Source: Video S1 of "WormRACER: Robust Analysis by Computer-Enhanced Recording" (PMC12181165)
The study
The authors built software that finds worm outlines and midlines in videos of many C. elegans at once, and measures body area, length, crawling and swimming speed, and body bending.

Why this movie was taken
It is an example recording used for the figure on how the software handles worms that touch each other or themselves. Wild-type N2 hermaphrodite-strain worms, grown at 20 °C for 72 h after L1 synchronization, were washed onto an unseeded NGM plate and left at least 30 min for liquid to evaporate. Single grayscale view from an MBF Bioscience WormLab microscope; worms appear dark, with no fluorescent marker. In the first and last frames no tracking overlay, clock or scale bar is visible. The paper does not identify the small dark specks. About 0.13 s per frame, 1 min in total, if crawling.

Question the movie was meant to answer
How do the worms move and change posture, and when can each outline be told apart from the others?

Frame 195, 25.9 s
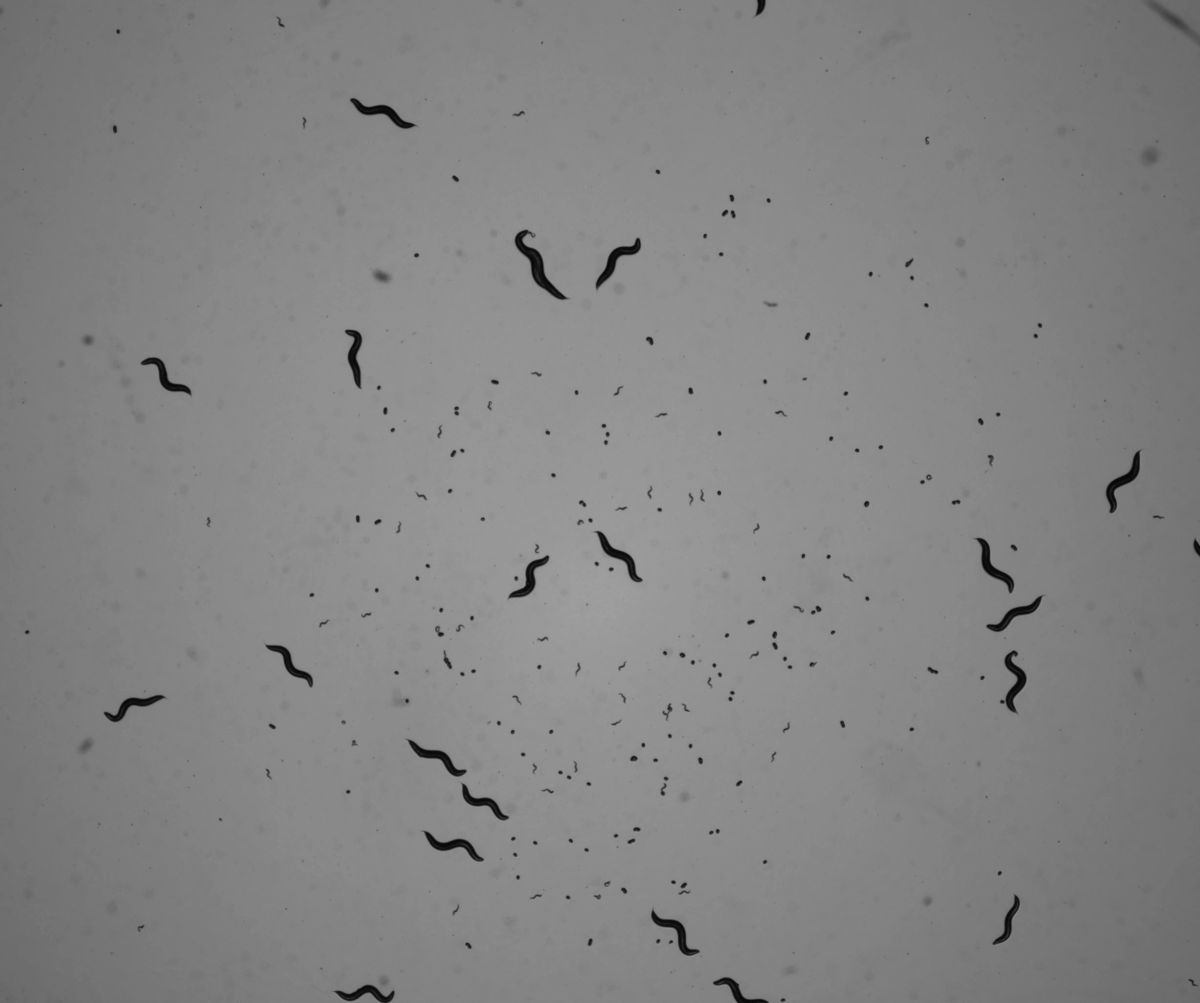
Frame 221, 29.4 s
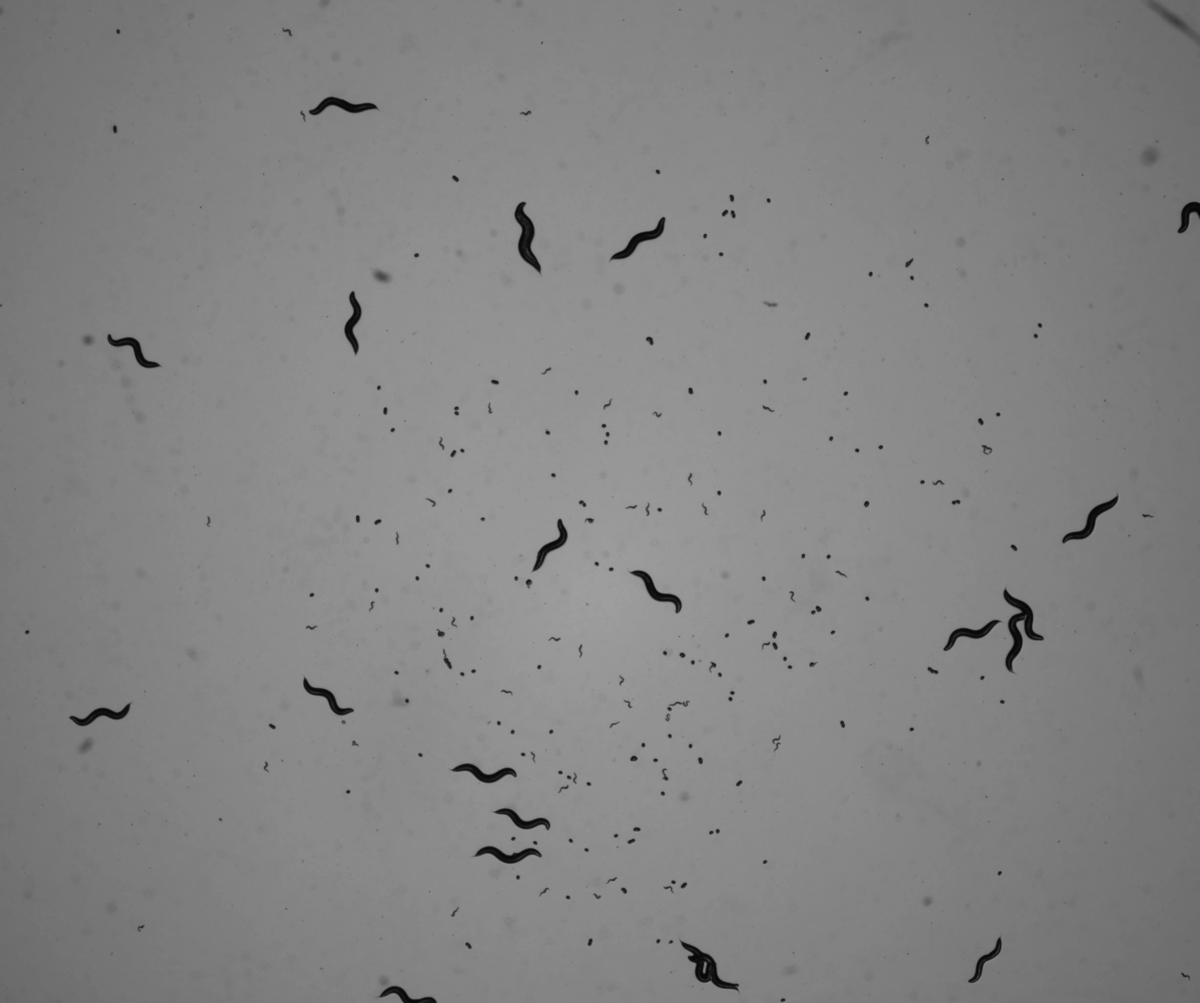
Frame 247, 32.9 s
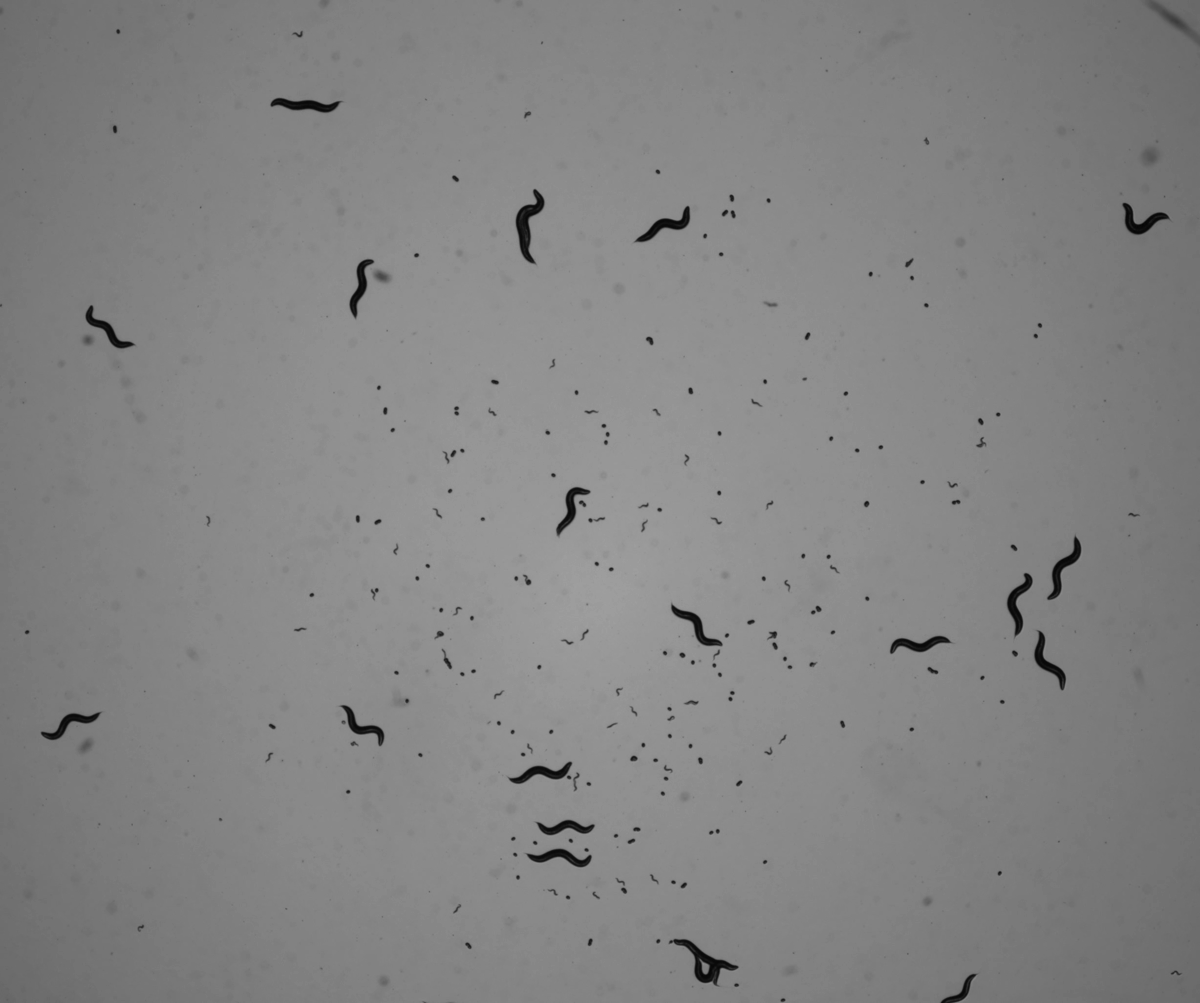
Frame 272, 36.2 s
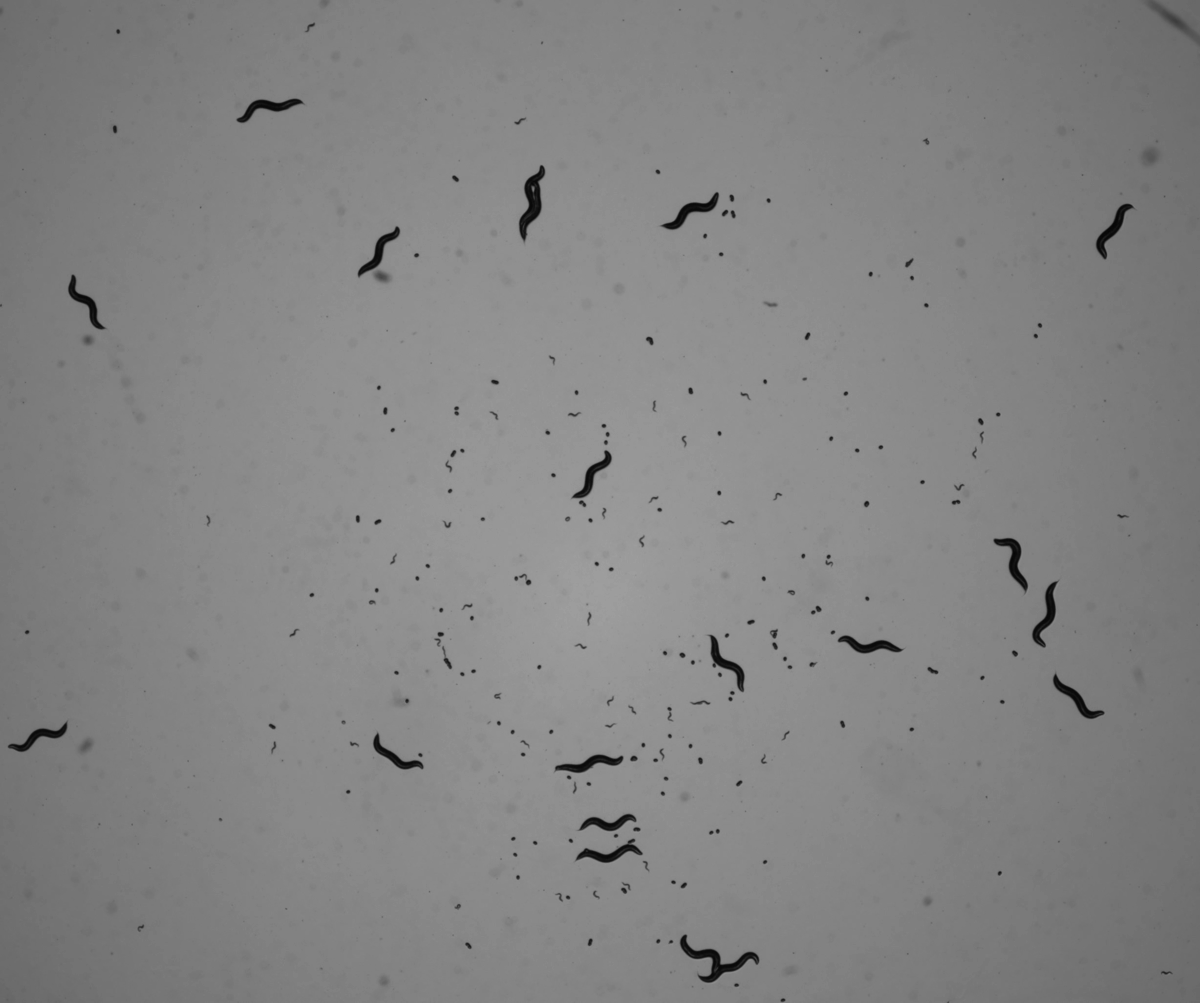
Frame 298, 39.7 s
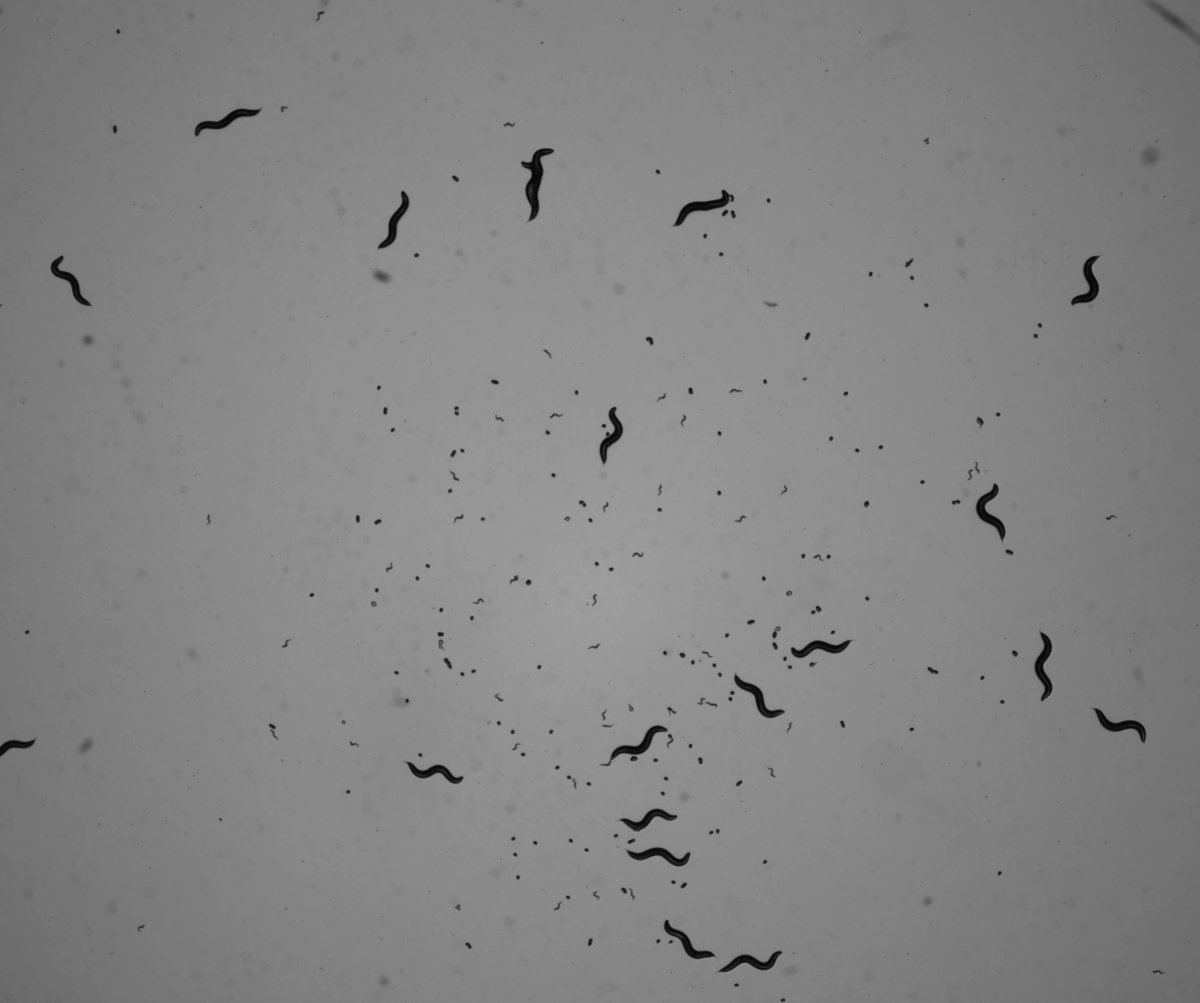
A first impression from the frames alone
Two adults stay locked flank to flank with matched bends for over 30 s while their heads can swing independently. Frames: from about 25.9 s the two bodies resemble one double-width worm, with tails trailing and blunt fronts leading. Other contacts usually part within about 3 to 12 s. The fronts fork near 34.5 and 39.7 s while the rear bodies stay matched, then close again. Speed is about half that of neighbours before 43 s, near normal at 43 to 53 s, and nearly zero around 54 to 56 s. Inference: the bodies may be held by the shared water film and phase-locked by mutual obstruction, with the heads still under individual control. The slow early phase could be two wave rhythms working against each other before locking. For the outline question, this is the contact that locomotion alone never resolves.

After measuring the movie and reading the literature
Two colliding worms stay stuck side by side
In one recording of crawling roundworms, one pair out of twelve contact episodes stayed stuck together for over 40 seconds, mostly side by side with roughly matching bends, which fits the known sticking of wet worms but does not show what held them or why they were slow.

What cannot be shown comes first. This is one pair in one crawling movie. Nothing here tests what held them together, and the test linking their slowness to mismatched waves failed: time-shifted controls matched the correlation 14% or 66% of the time, depending on the measure.

What is seen is a long contact. Of 12 merged-outline episodes, 1 lasts 41.7 s and ends only at the picture edge; the other 11 last 0.3 to 10.8 s. Some of those 11 are repeat touches or three-worm groups, so independent contacts number about nine. From about frame 190 to 450 the two lie side by side, heads forward. Forked heads and an open gap show two animals.

Their bends are not matched throughout, as the first reader wrote. At frames 257-308 the heads separate, a gap opens, and trunk-width variation doubles. The worms stay attached through this, which argues against two worms that merely share speed and heading.

To test matching directly, I traced the outer edge of each worm. In frames 308-398 relative phase moved 0.29 cycle, against about 0.21 for the two sides of one worm; 1 of 21 unattached pairs agreed as well. The pair is thus more alike than most separate worms, though looser than one body. Touching bodies must look alike to some extent, edge correlation was no higher than in the early period (0.63 against 0.69), and cycle counts varied with smoothing. True locking of the rhythms remains an inference.

The pair moves at about half its neighbours' speed before frame 308, then at 9.4 and 11.4 px/s against 12.3 and 12.5, and slows again after 395. The slowest bouts, near frames 225-240 and 405-420, come when the bodies conform. This counts against rhythm conflict as the reason; a worm pausing is as likely. The reported near stop is only a slowing.

The likeliest holding force is the water film: Sugi and colleagues report attachment of colliding worms by surface tension, and one pair together for at least 620 s. Detergent in the wash may weaken this. A review reports synchronized swimming at close range; its original source could not be opened. The source paper censors such contacts and shows none that last. The other movie shows swimming and is no fair control.

This is an ordinary kind of event, seen once, with a little new detail and no mechanism.

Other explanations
(a) Obstruction plus similar speed and heading, no adhesion: about 20%. For: 11.4 against 12.5 px/s late, and 1 of 21 unattached pairs agree as well. Against: contact persists through the forked, gapped bout. (b) One body partly on top of the other under the same film: about 30%, a variant of the main explanation. For: width 1.5 times a single, dark mid-body after frame 310. (c) Active following or mating-like contact: about 7%; no tail scanning seen. (d) Segmentation artefact or one wide worm: under 1%. (e) The reader's idea that slow early travel comes from two rhythms working against each other: about 25%. Against: the slowest early bout (about 3.8 px/s, frames 225-240) and the late slow bout (about 5.2, frames 405-420) happen while the bodies conform with no gap; no correlation beyond time-shifted controls. A pause or reorientation by one worm holding back the other is at least as likely.

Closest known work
Nearest opened: PMC6379388, Sugi et al. 2019. Same: colliding C. elegans attach by surface tension, align (43 collisions), and one collided pair moved together for at least 620 s. Different: on plastic lids, isolated dauer or densely propagated worms; the passages I read give no wave phase or speed within a pair. PMC12665682, 2025 review (opened): says Yuan et al. 2014 found gait synchronization of swimming worms, more often when closer, and mentions a crawling model by Niebur and Erdos 1991. Yuan et al. (PMC4024909) could not be opened and was judged only through the review. Left as new: at most one example of day-1 N2 adults on agar with a rough time course; no mechanism.

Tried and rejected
Mismatch as the cause of slowness: not supported by the time-shift test and withdrawn as a claim. Whole-cycle phase slips: seen in the unwrapped trace but changed with smoothing and reference choice, and the two flanks' counts for 308-398 came out 4.5 and 3.3, so not claimed. Chance agreement: 1 of 21, 5.5% of 91 by a different midline measure in 308-398 and 21% of 66 in 188-258. Double-width worm: rejected. Frame duplication: none. Automatic branch count missed forks at 395 and 439, so it is only a lower bound. Scripts that stopped with errors were corrected and rerun. Earlier wording that the other long episodes were the three-worm ones was wrong: the 10.5 s and 6.0 s episodes stay at two-worm size.

